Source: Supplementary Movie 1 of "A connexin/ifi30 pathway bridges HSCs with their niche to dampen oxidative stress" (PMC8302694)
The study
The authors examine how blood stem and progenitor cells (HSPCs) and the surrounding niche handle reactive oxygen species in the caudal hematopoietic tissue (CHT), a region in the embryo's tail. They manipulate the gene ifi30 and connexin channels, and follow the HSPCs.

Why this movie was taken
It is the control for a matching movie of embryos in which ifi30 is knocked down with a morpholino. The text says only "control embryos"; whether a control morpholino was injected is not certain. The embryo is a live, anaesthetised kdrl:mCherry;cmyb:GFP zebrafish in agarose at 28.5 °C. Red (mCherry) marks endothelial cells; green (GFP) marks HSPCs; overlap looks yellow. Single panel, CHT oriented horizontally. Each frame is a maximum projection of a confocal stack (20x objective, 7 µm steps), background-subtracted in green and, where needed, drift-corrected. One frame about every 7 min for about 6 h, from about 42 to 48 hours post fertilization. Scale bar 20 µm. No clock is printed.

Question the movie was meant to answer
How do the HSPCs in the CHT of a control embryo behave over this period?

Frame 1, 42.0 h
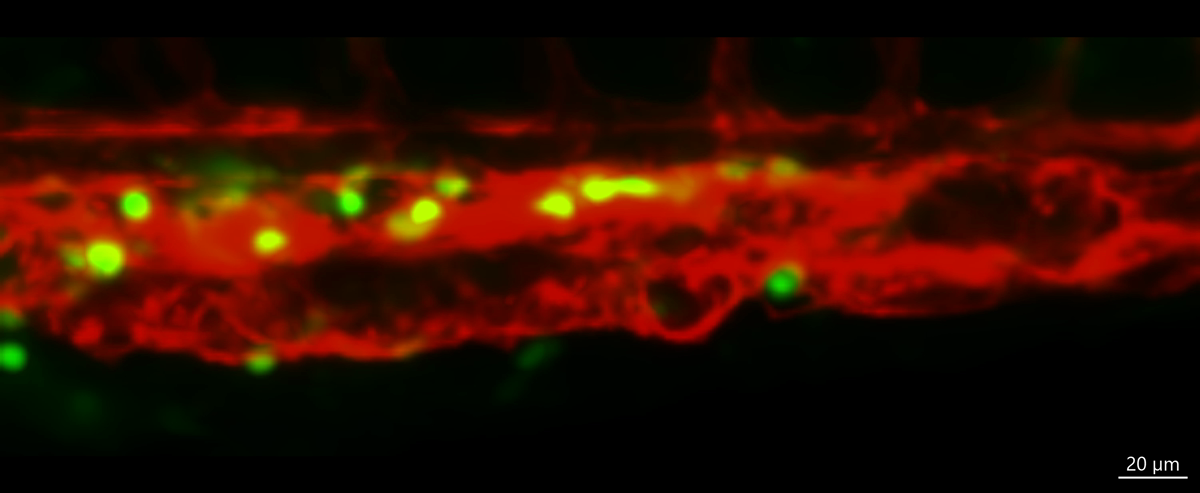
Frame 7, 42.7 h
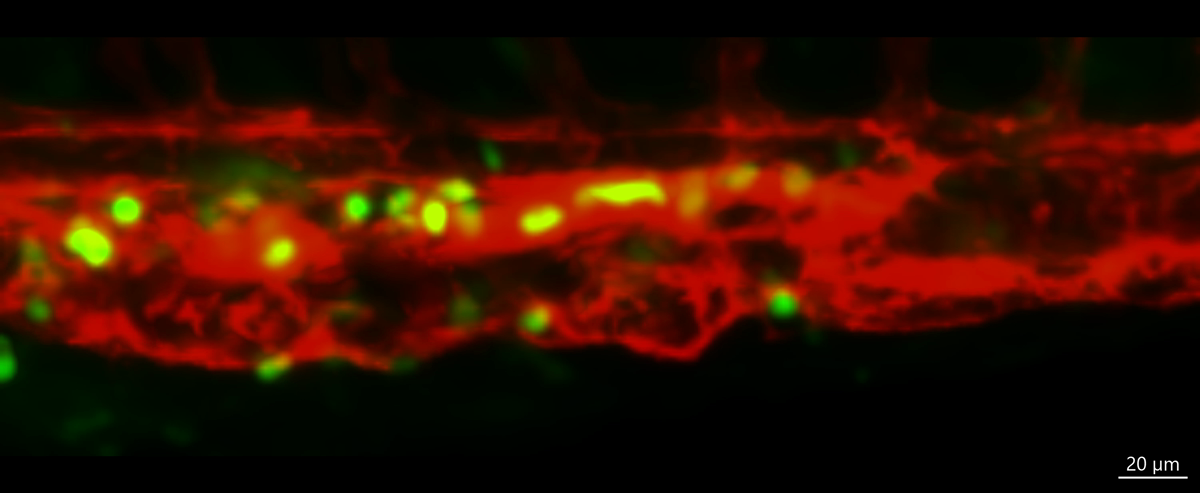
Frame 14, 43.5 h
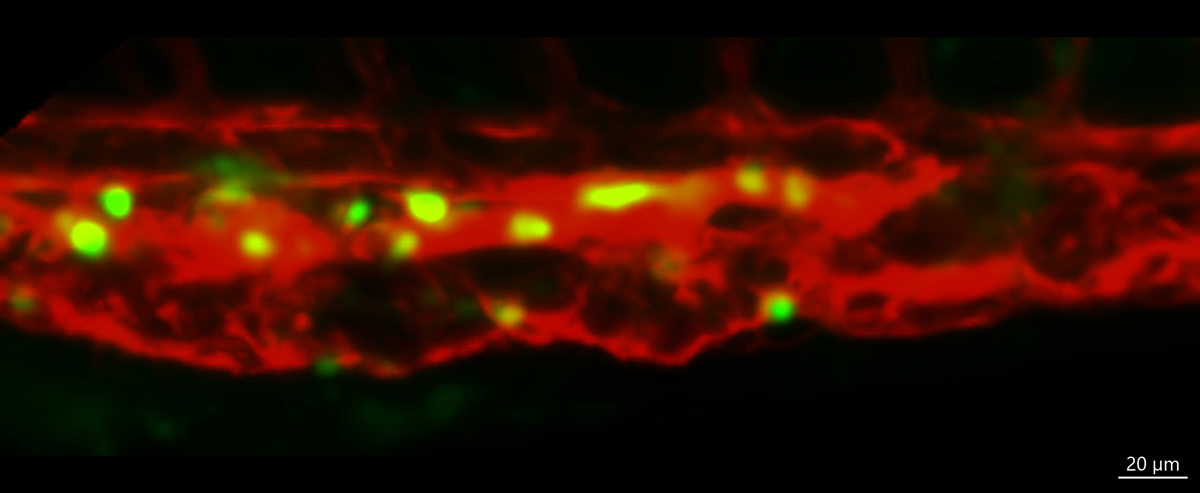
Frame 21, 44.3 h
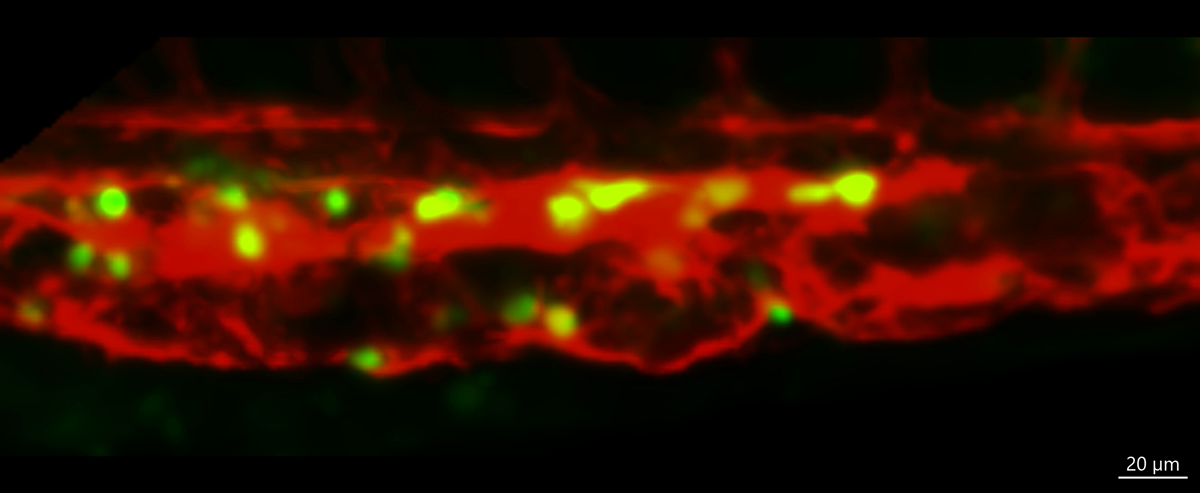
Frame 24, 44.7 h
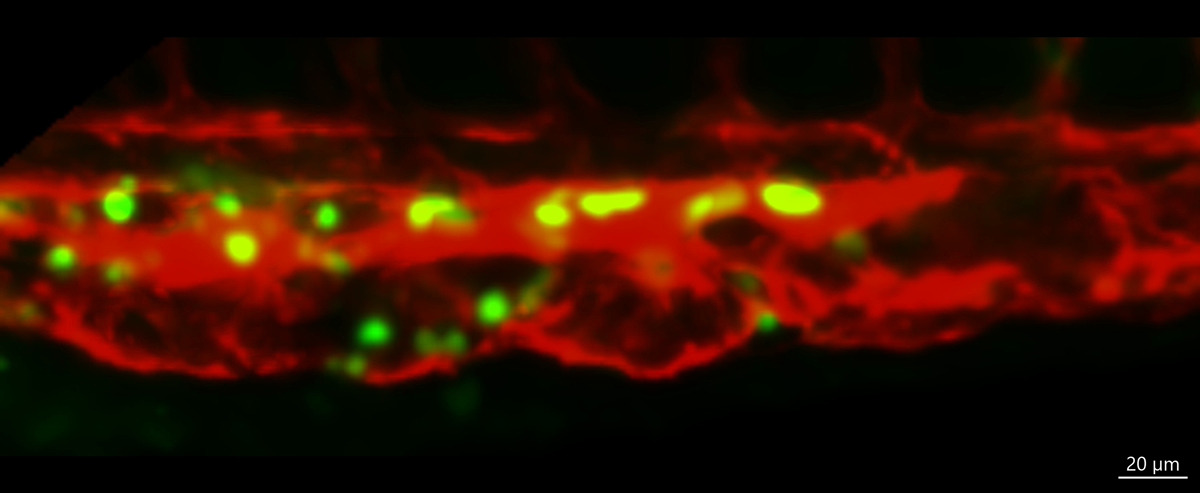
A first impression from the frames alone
A GFP cell crawls about 30 µm along the ventral wall, then stays near one spot for most of the next 4 hours. Frames: a cell on the ventral wall barely moves from 42.0 to 42.6 h. It then advances in one overall direction along the wall until about 43.8 h, roughly 30 µm in just over an hour, in steps of about a cell diameter or less, and looks flattened on the wall at 43.6 h. A GFP cell then remains within several micrometres of the stopping point almost to the end, apart from dimming and stretching off the wall near 46.7-47.3 h. The notes treat ventral cells mainly as passing and do not trace this journey. Inference: wall-guided search followed by arrest at a preferred site. The cell could be an HSPC or a perivascular myeloid cell, and replacement by another cell is possible.

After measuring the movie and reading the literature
Cell creeps along vessel wall, then meets another
In one control zebrafish embryo, one green-labelled cell creeps about 25 µm along the outer edge of the tail vessel network and meets a dimmer green cell already there; one bright cell, which could be either of them, then sits near the meeting point for about three hours.

What could not be tested comes first. The movie is a maximum projection with one blood reporter, so it gives neither depth nor cell type, and one seven-minute gap hides a key step.

The niche in the zebrafish tail is a venous plexus where blood stem and progenitor cells settle. The first reader saw one green cell crawl about 30 µm along its lower wall and stay. The crawl is real: one of five green tracks on this wall stays put until about 42.7 h and then covers about 25 µm by 43.6 h. Horizontal drift is at most about 3 µm then, though a reference cell moves 7 µm vertically, which I did not correct.

The stay belongs to a cell of uncertain identity. A dim, flat green cell was already on the wall ahead, and the two paths close to a V. The 'flattened cell' at 43.6 h is the two end to end. In the next frame one bright body is left. It has the crawler's earlier brightness, but lies 1.4 µm from the resident's last place and about 10 µm from the crawler's. I give about even odds that it is the crawler. A dim body reappears at 44.7 h where the crawler was last seen. Green sums cannot separate overlap, replacement or engulfment.

The bright cell keeps its place along the wall to within about 6 µm and slides back a little. Drift explains only part of that. It is at or near the wall for about 2.9 h, then stretches, dims, and ends about 13 µm from the outer edge, so it does not stay on the wall.

Of three other movies, one shows a similar crawl and stop: Movie 9, untreated, one cell, about 56 µm uncorrected, then a position inside the wall. Movie 2 shows passage without a long stop; Movie 10 was judged only by eye. An outside-to-inside order thus appears in two of four movies, but neither track is unbroken, and in this movie the cell was never clearly outside.

The paper uses Movie 1 for cell counts, plotted in Supplementary Fig. 9f. The nearest opened source is a review of how stem cells arrive, are guided to capillaries and are retained here; long macrophage contacts are also known. What is left is a single local path. 'Search followed by arrest at a preferred site' is untested, and whether the cell is a progenitor or myeloid cell is unknown.

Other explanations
1) Replacement: the crawler dims or leaves focus and the resident brightens; evidence above; ~40%. 2) Engulfment or fusion: one body in f16-23, disc sums 33+35 (f15) then 85, 92. Against: the crawler alone gave 62-77 earlier, box sums fluctuate 41-136 in f9-17, 7 µm z-steps, no macrophage marker; ~7%. 3) Crossing of the wall from outside to inside: same order of heights in 2 of 4 movies, but 0 of 2 tracks is unbroken. Against in this movie: the cell is at the outer edge (within ~1 µm, f1-10), never clearly outside it; projection has no depth; wall texture changes abruptly at f40-41; ~12%, can coexist with the others. 4) Search and arrest at a preferred site: no test supports it. A dim body also lingers near the site (f24-52), but the stop coincides with meeting a cell and no independent arrivals were counted; ~8%. 5) Tissue drift or spliced frames as the cause of the crawl: <3%.

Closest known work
Nearest opened: PMC6422921 (passages), a review of HSC arrival in the CHT: endothelial 'cuddling', VCAM+ macrophages directing HSCs to venous capillaries and retaining them. Same: cells move locally and are retained at vessel walls. Left as new: only one cell's path along the ventral outer wall, with identity broken at a meeting. PMC9524573 (passages): macrophage contacts with CHT HSPCs up to 45 min, also with cmyb:GFP, including grooming and engulfment. Same: two cells meet; differs: two-colour identification there, none here. PMC9531293 (passages): same lab and line; counts over time, no wall path in those passages. The original cuddling and macrophage papers (Tamplin 2015, Li 2018) were not found in the searches and were not read, so prior description of such paths is not excluded.

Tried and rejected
Drift as cause of the crawl: rejected. Drift as the whole cause of the backward slide in f16-37: rejected; it explains 15-26 of 37 px. My first version said 'mostly local drift', which the local correction (15 of 37) does not support. Single flattened cell at 43.6 h: rejected, two bodies. Fusion from summed green: undecidable. Wall height failed in f24, 25, 29, 34, 42 and 45-48 (no edge or wrong edge), not used. Stepwise drift registration gave many zero steps in y and may underestimate y drift (reference cell moved 26 px by f16, local red 4). Reference cell tracker lost after ~f38. Movie 9 automatic track misassigned some points and was read beside images. Wall-track count of 5 is by eye from the kymograph.

